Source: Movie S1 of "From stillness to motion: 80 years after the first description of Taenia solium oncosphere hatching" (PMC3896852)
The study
The authors film a living oncosphere, the microscopic embryo of the pork tapeworm Taenia solium, to show in motion a stage previously described from diagrams and photographs. Eggs were treated by a published protocol (Kyngdon et al.), not detailed in the paper. Hatching means disaggregation of the embryophore, the egg's protective coat; activation is a later step that takes place in the presence of bile salts.

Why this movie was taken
It is the paper's only movie. It follows one oncosphere that has already hatched and, at the start, is still surrounded by the oncospheral membrane. The oncosphere (also called hexacanth) carries hooks, described as a stem with a sickle-shaped end. Single panel, optical microscope (Olympus AX70 with a camera attachment); no fluorescent marker is mentioned, and the blue-violet tint is not explained as a label. Playback is speeded up 5 times. No clock or scale bar is seen in the two frames checked; the paper gives whole eggs as 26-34 µm.

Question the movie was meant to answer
What do the oncosphere, its hooks and the surrounding membrane do during activation?

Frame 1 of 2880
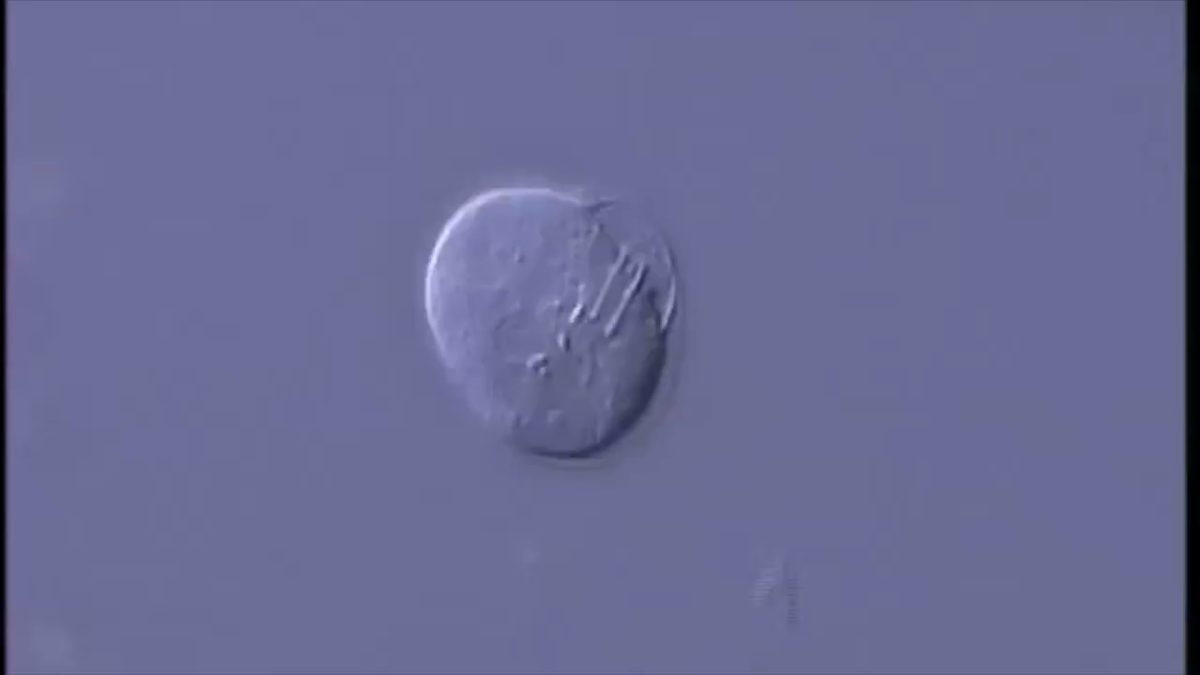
The oncosphere is a six-hooked larva built to leave the gut. In the taeniid Echinococcus multilocularis, three pairs of hooks are worked by muscles attached to each hook's collar and inner base, not to its surface in general (PMC5040746), and gland cells that open between the hooks are thought to help penetration (PMC6061043). In T. solium, gut fluids break up the embryophore, then intestinal fluid stimulates the larva to activate and tear open the oncospheral membrane (PMC4749246). The movie asks how hook movement and membrane loss fit together: the larva may tear its way out, the medium may weaken the membrane, or, probably, both contribute.

This larva has hatched but is still enclosed. No embryophore blocks surround it. A faint outline, the oncospheral membrane, runs close around the body, and a sharper inner dome stands clear of the tissue at the hook-bearing pole. The dome is probably the hook region membrane, a separate cap over a cavity into which the blades project (described in Echinococcus, PMC5846836), though a fold of the outer membrane is possible. Two parallel hooks, probably the median pair, point their outer ends toward this space; each has a collar and a bent blade. A bright wedge where the dome meets the flank may be a lateral blade. Refractile granules deeper in the body cannot be identified without a label. A single frame cannot yet tell whether the muscles are contracting.

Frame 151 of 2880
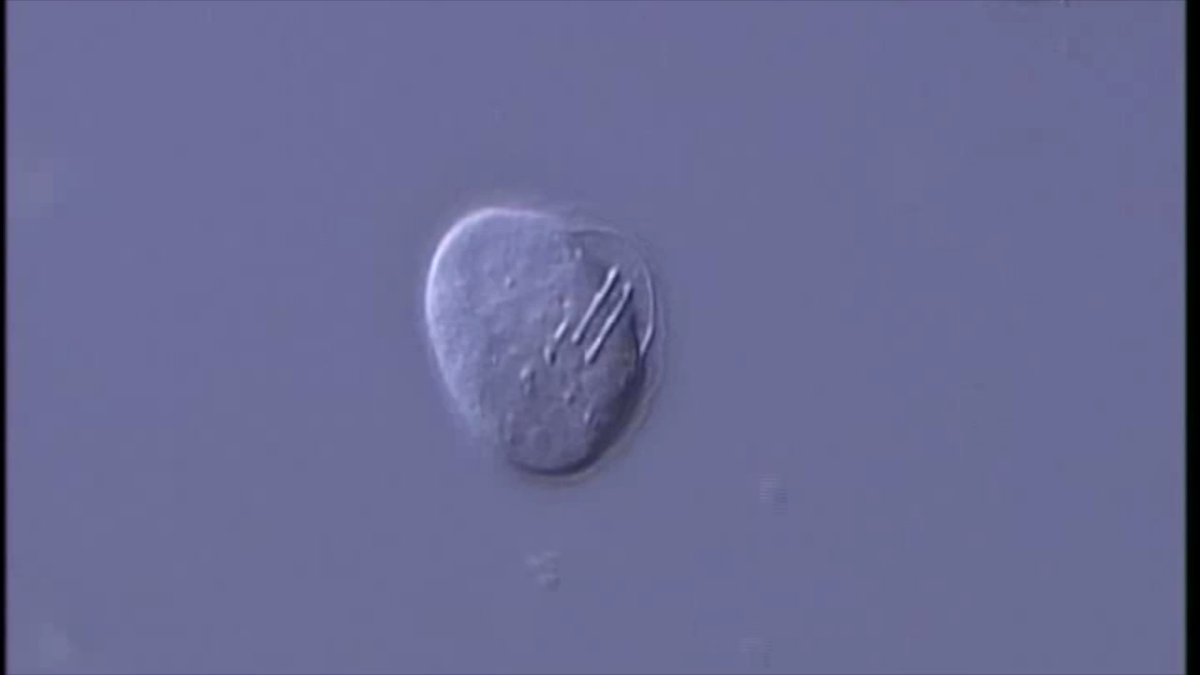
The oncosphere is alive and contracting inside its envelopes. The two parallel stems tilt together away from their starting angle, then swing back past it, while the body indents beside the hook pole and later becomes narrower. This paired pivoting with a change in body shape fits muscles pulling on the stems and squeezing the soft body around them; passive rolling alone would not easily deform the body this way, though some rotation or focus shift may add to the apparent tilt. The stems stay nearly parallel, so the pair is probably driven as a unit.

Two separate outlines now run side by side at the hook pole: a sharp inner dome over the blades and a fainter outer line that continues around the rest of the body. The outer one is the oncospheral membrane; the inner dome is probably the hook region membrane. The narrower body leaves a visible gap along the flank, so the oncospheral membrane follows the body only loosely. The bright wedge at the dome's edge stays inside the outer line, and nothing here shows piercing.

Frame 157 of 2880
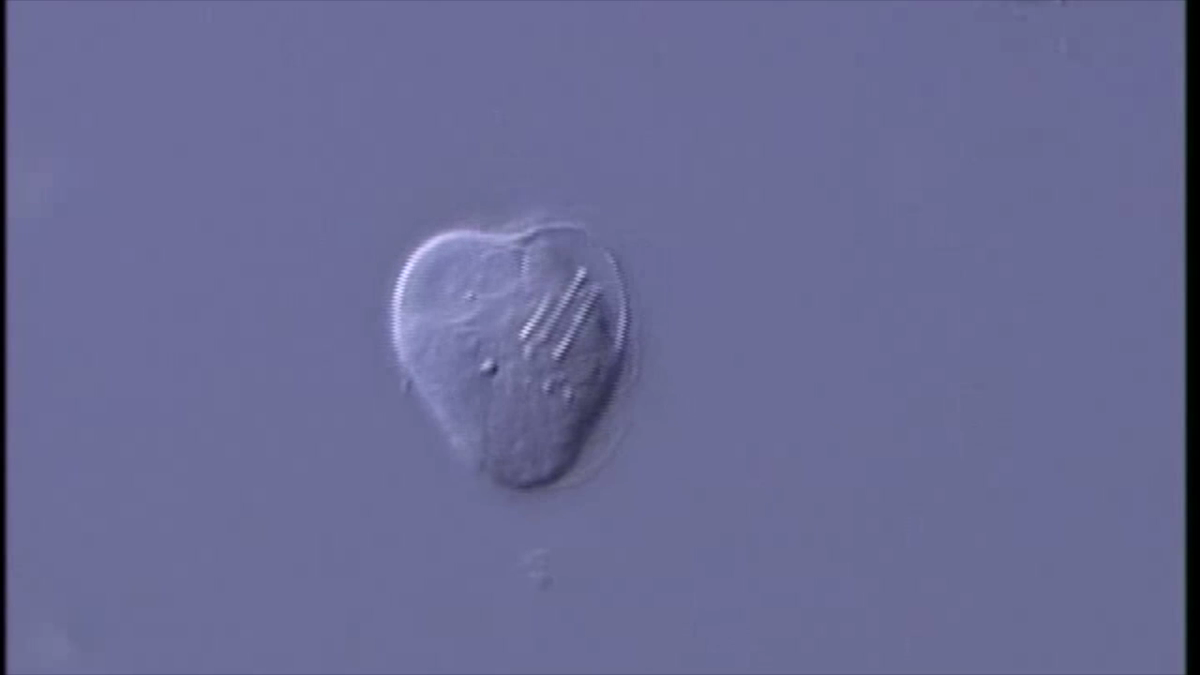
The oncosphere makes a fast, whole-body contraction, going from an ovoid to a heart shape within a few frames. The wall sinks in beside the hook pole, while the opposite end narrows to a blunt cone. The hook-bearing half and its stems are moving sideways quickly enough to give comb-like edges, a video-interlacing effect, yet the narrow end is sharp and nearly still. This uneven motion argues for muscle contraction rather than drift. Muscle probably shortens near the cleft and squeezes the soft, nearly constant-volume body, pushing tissue elsewhere.

The median stems travel with the body and barely change angle, so this is not a hook stroke. A third stem, probably from a lateral pair, now lies clearly parallel to them, through its own movement or a slight body roll.

The oncospheral membrane still encloses the hook pole and stands away from the narrowed flank. It accommodates this squeeze, with no visible tear.

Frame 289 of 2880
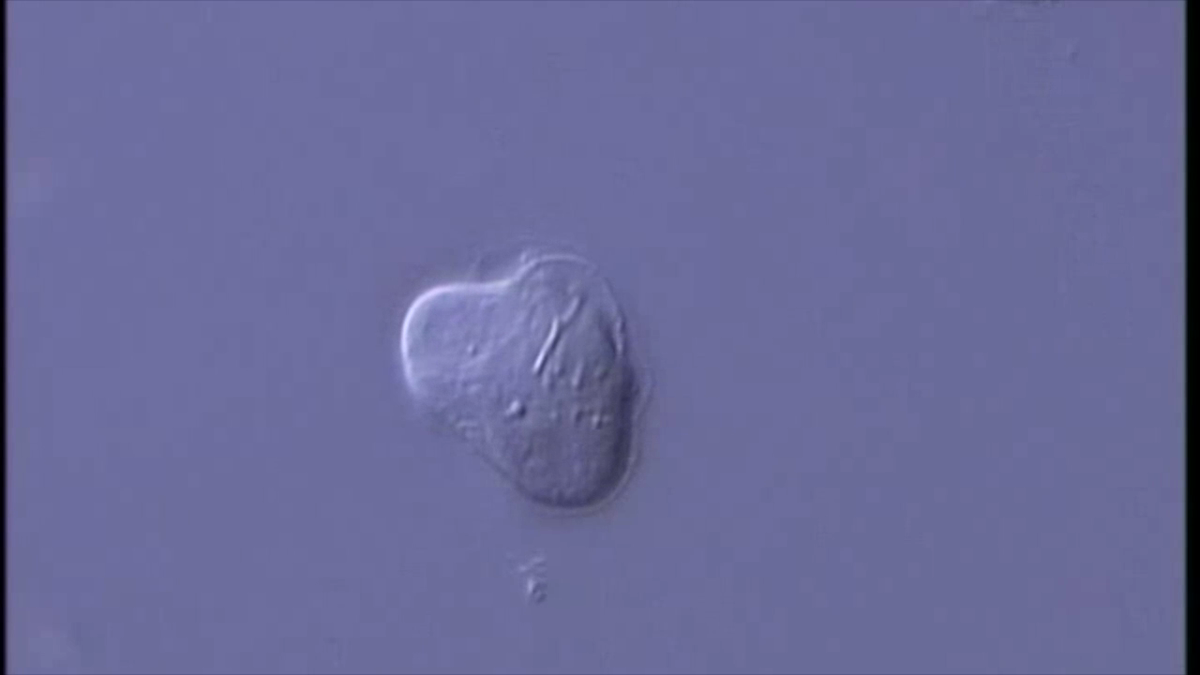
The oncosphere completes its squeeze quickly, then largely holds it. The narrow end first juts out as a pinched cone, then widens again, while a cleft sets off a blunt side lobe from the hook-bearing region. This two-lobed shape lasts through most of the interval, so the muscle is probably keeping up tension rather than twitching. Displaced tissue probably fills the lobe.

One hook now lies in profile, showing a straight stem, a collar at mid-length and a curved blade. The blade first reaches close to the hook pole and the hook drifts only slightly for most of the hold. Late on, in one short step, the hook tilts and sits deeper as the whole body shifts, and a slim structure, probably a lateral blade, appears at the flank. A small contraction that draws the hook back would explain this, but the disappearance of the parallel stems suggests that body roll or focus also contributes.

The sharp dome over the hook pole stays close above the blade, while the fainter oncospheral membrane outside it bridges the cleft without following it inward. It remains around the opposite end, with no visible breach. Deformation and hook movement have not yet freed the larva.

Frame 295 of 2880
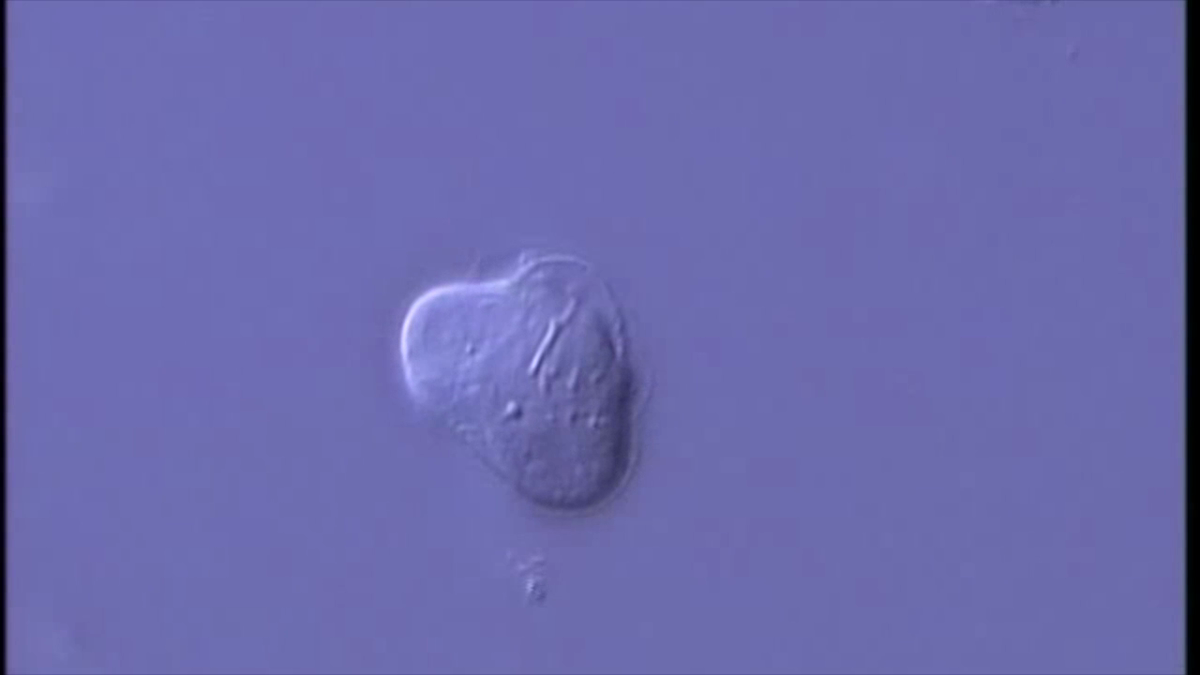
The oncosphere holds its two-lobed posture almost unchanged over these few frames. The cleft beside the hook pole stays equally deep, and the side lobe neither refills nor draws in further. The profiled hook keeps nearly the same angle and depth, with the short rod-like structures still beside its inner end, so there is no new hook stroke. The tiny shifts of the hook, the granules and the narrow end are too small to count as a contraction. This steadiness fits muscle still holding tension, although a soft body that is slow to recoil after the squeeze would look the same over so short a time.

The dome, probably the hook region membrane, still arches over the hook pole, and the fainter oncospheral membrane outside it bridges the cleft and stands off the flank, with no opening visible. The whole field, including the empty medium, brightens together, so this is a lighting or camera change, not clearing of the tissue or a response of the larva.

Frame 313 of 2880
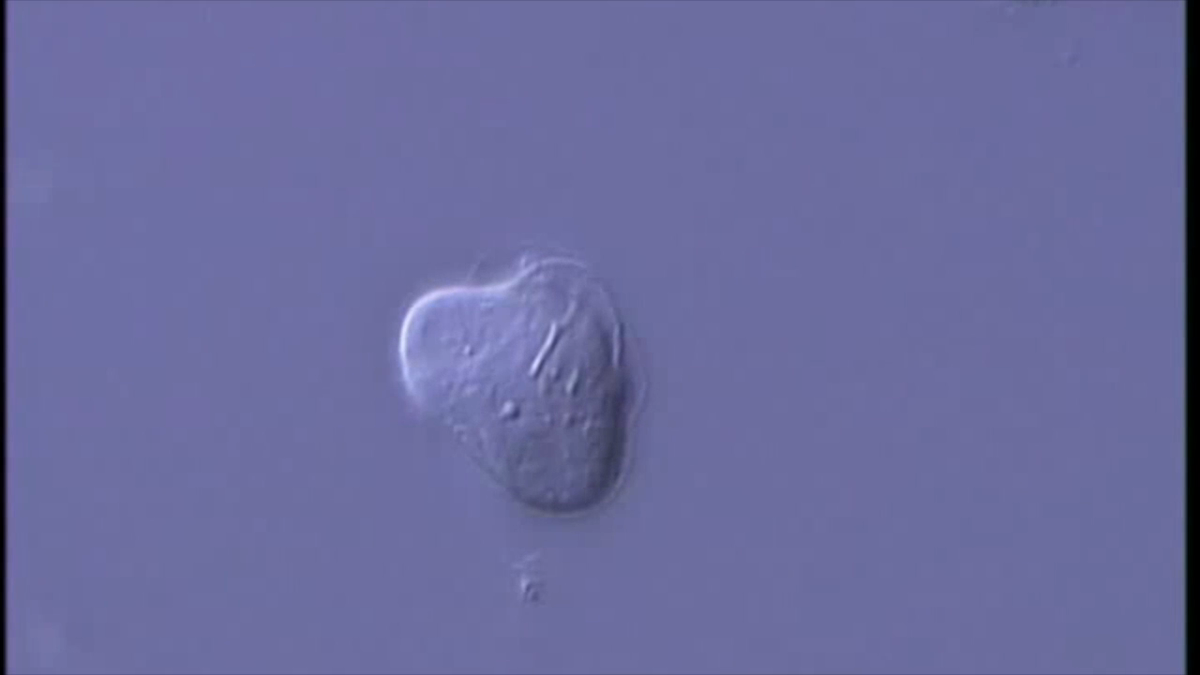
The oncosphere is still holding its two-lobed posture, with no new squeeze or hook stroke. The side lobe keeps its rounded outline and the cleft its depth, while the profiled hook stays at nearly the same angle. The longer this shape lasts without relaxing, the more it favours muscle keeping up tension over slow passive recoil, though a soft body resting in a stable shape is not excluded.

By the end, a slim structure along the flank, probably a lateral hook blade, and the short rods near the profiled hook's inner end stand out more clearly, while part of the nearby row of granules fades. This could be a slight internal shift or roll carrying parts into and out of focus; it is too small to show a separate hook movement.

Both outlines remain, the dome over the hook blades and the fainter oncospheral membrane outside it, which stands off the flank without a visible tear. The held contraction is not visibly opening either.

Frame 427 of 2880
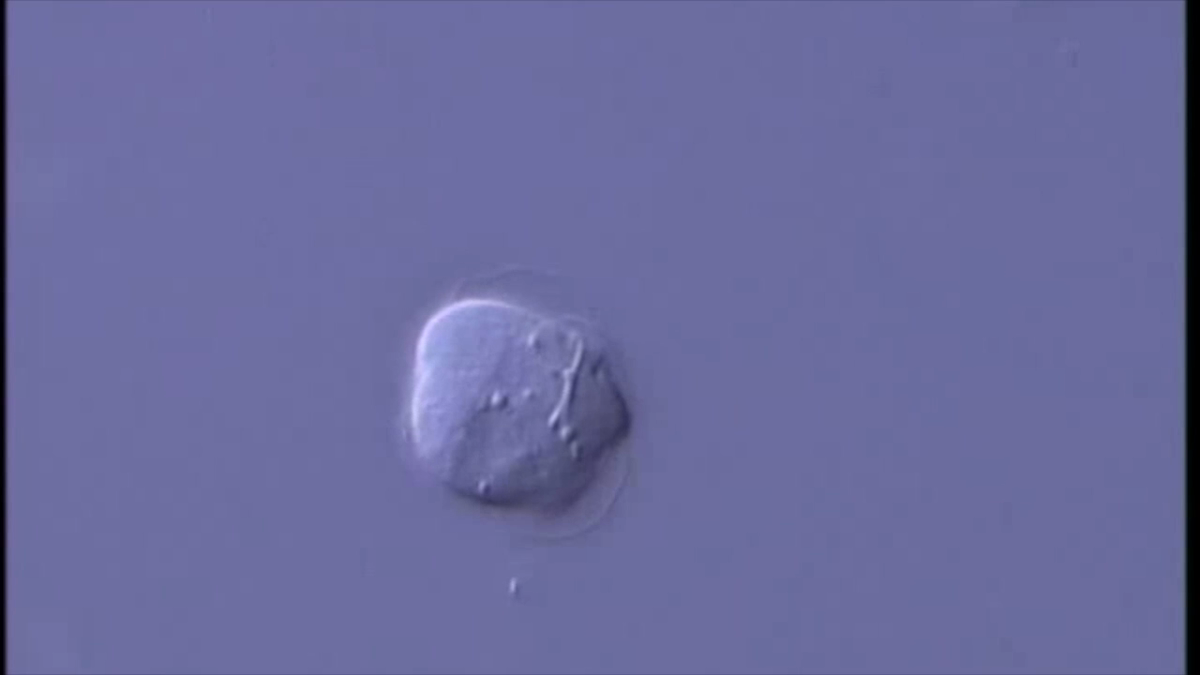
The oncosphere abandons its held two-lobed posture for a new squeeze. A constriction first sets off its narrow end, which briefly protrudes as a blunt knob and then withdraws as the cleft beside the hook pole flattens. A notch in the side lobe's flank grows shallower but remains, and the body ends compact, with a pointed bulge near the hooks. Muscles probably shorten at different places in turn, shifting the soft tissue; some may move out of the focal plane. The change is quick at first and slow by the end.

The profiled hook swings more upright during the fast phase, then tilts partly back, its collar and curved blade becoming clearer. Muscle may drive this, but body reshaping or roll could carry the hook too. A second, shorter blade comes into view between this hook and the bulge as the body changes shape, so roll probably contributes.

The oncospheral membrane does not follow the withdrawn end: it stands off as a smooth arc there and over the opposite side of the body. It therefore seems to hold its own shape around a space, probably fluid-filled, with no visible breach.

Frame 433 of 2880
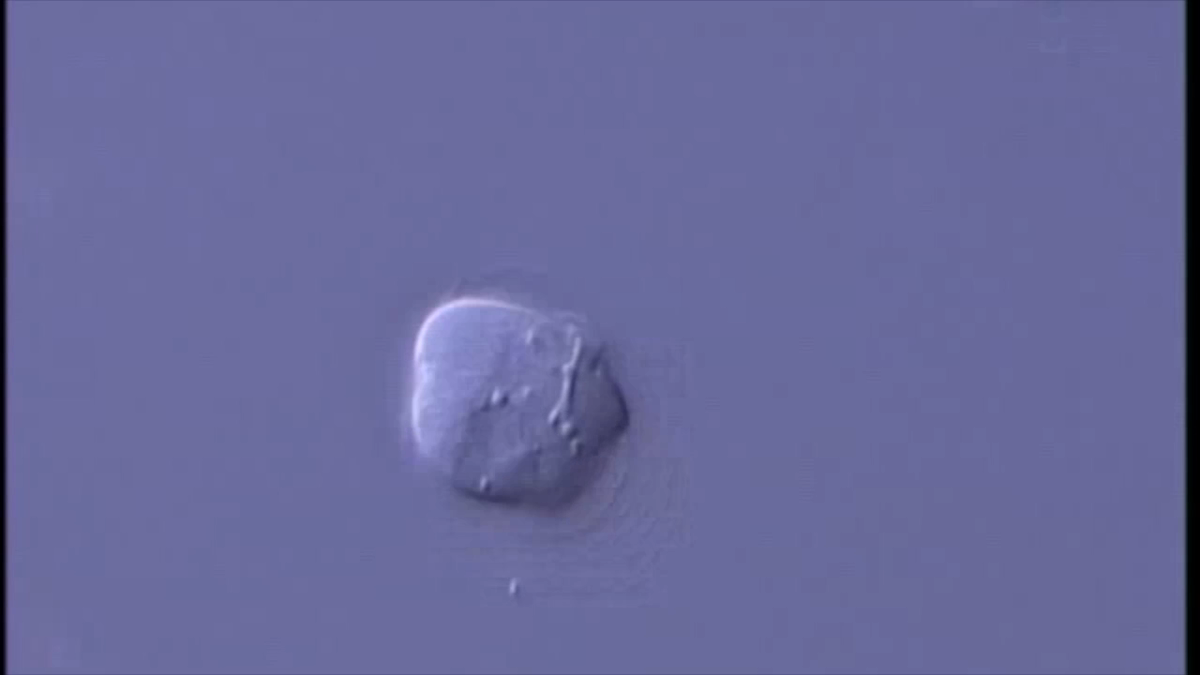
The oncosphere pauses in the compact shape left by its last squeeze. The pointed bulge near the hooks stays put, and the profiled hook keeps its angle, as do the short rods at its inner end and the deeper granules, so there is no new hook stroke or body contraction. A shallow dent still marks the side lobe's flank. The larva may be holding muscle tension or resting between contractions; this short interval cannot separate the two.

The oncospheral membrane's outline becomes much fainter around the withdrawn end and over the hook pole, almost at once, but this is not evidence of rupture or dissolving. Ripples appear at the same time around the larva and even beside a detached particle, which points to video compression hiding a thin edge. With no torn edge or body movement through a gap, the membrane is probably still in place.

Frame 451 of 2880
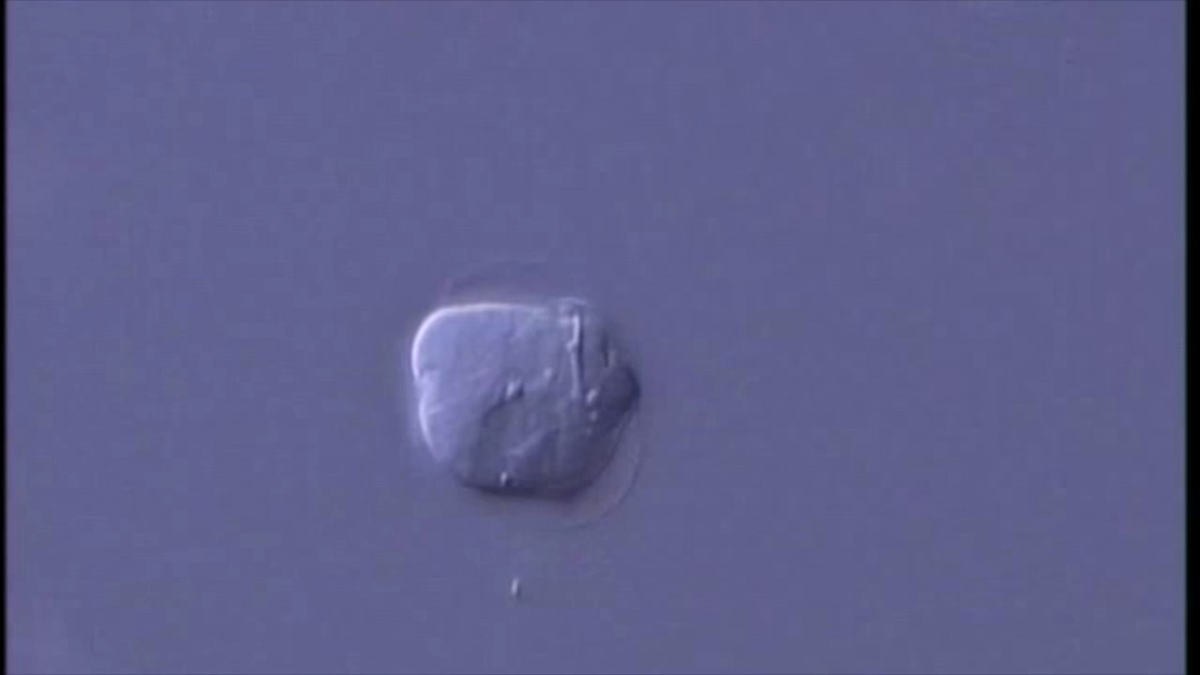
The oncosphere ends its pause with a slow, steady contraction that turns the profiled hook. The stem's inner end swings toward the pointed bulge while the hook's outer end, at the body edge, moves slightly the opposite way, so the hook pivots about a point near its tip. The short rods and deeper granules shift toward the bulge too, while the opposite flank stays nearly fixed. The body becomes slightly longer toward the bulge and narrower across it. Muscle is therefore probably squeezing the soft body and carrying the stem with its contents. A separate pull by hook muscles could add to the turn, and some roll remains possible.

The oncospheral membrane is visible again as a continuous arc beside the hook pole and around the withdrawn end, supporting the view that compression had hidden it. The bulge now comes close to this arc, which shifts slightly outward, perhaps pushed by the body, but no breach is visible.

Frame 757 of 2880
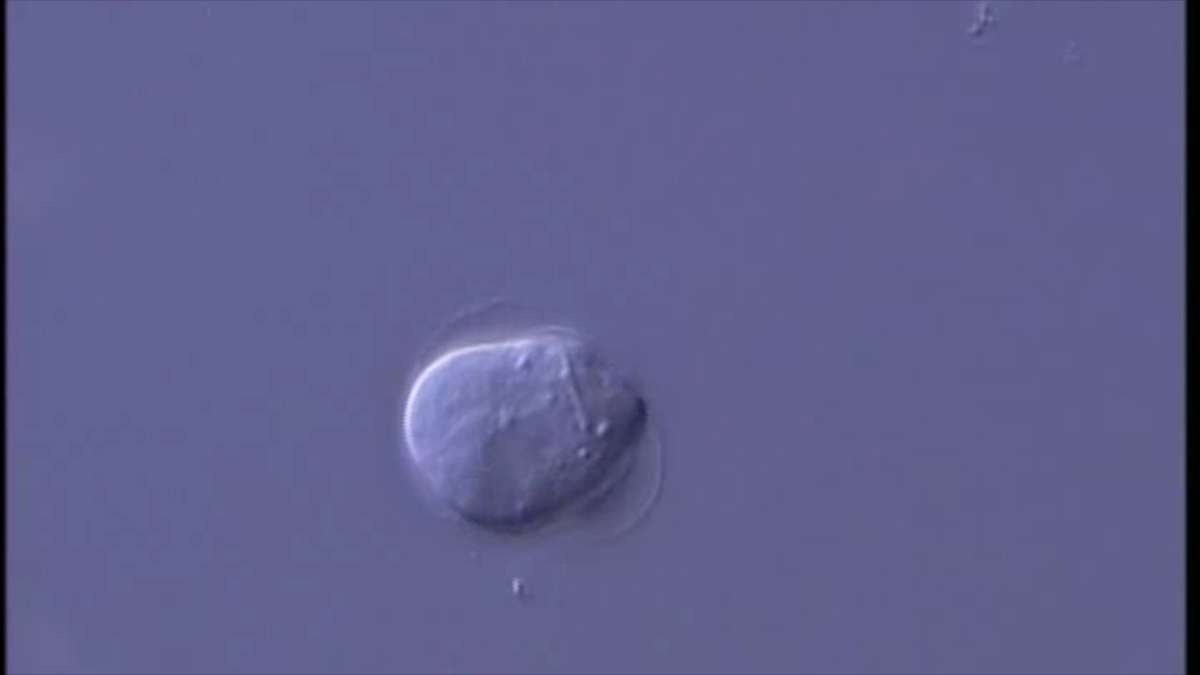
The oncosphere follows its last contraction with a quick change of shape, then rounds up slowly. Early on, the whole larva shifts inside the medium while the nearby particle stays put, and the membrane moves with it, so this is real displacement rather than stage movement. The squarish body becomes broader, and the notch in the side lobe's flank fills gradually, leaving a smooth oval with the pointed bulge still beside the hooks. Muscle around the notch is probably relaxing while tension persists near the bulge.

The profiled hook tilts further, mostly in the fast phase, then nearly holds its angle. Its collar becomes less distinct, and the shorter blade between it and the bulge fades, returns and fades again. Small roll or focus changes therefore continue while the body is otherwise quiet, and this is not a clear hook stroke.

The oncospheral membrane still stands off both sides of the larva. Separate fine nested arcs now cap the hook's outer end, close against the body. They are probably the hook region membrane pushed out or folded by the hook tip, with the outer membrane beyond. The bulge nearly meets the outer arc, and neither contact shows a breach.

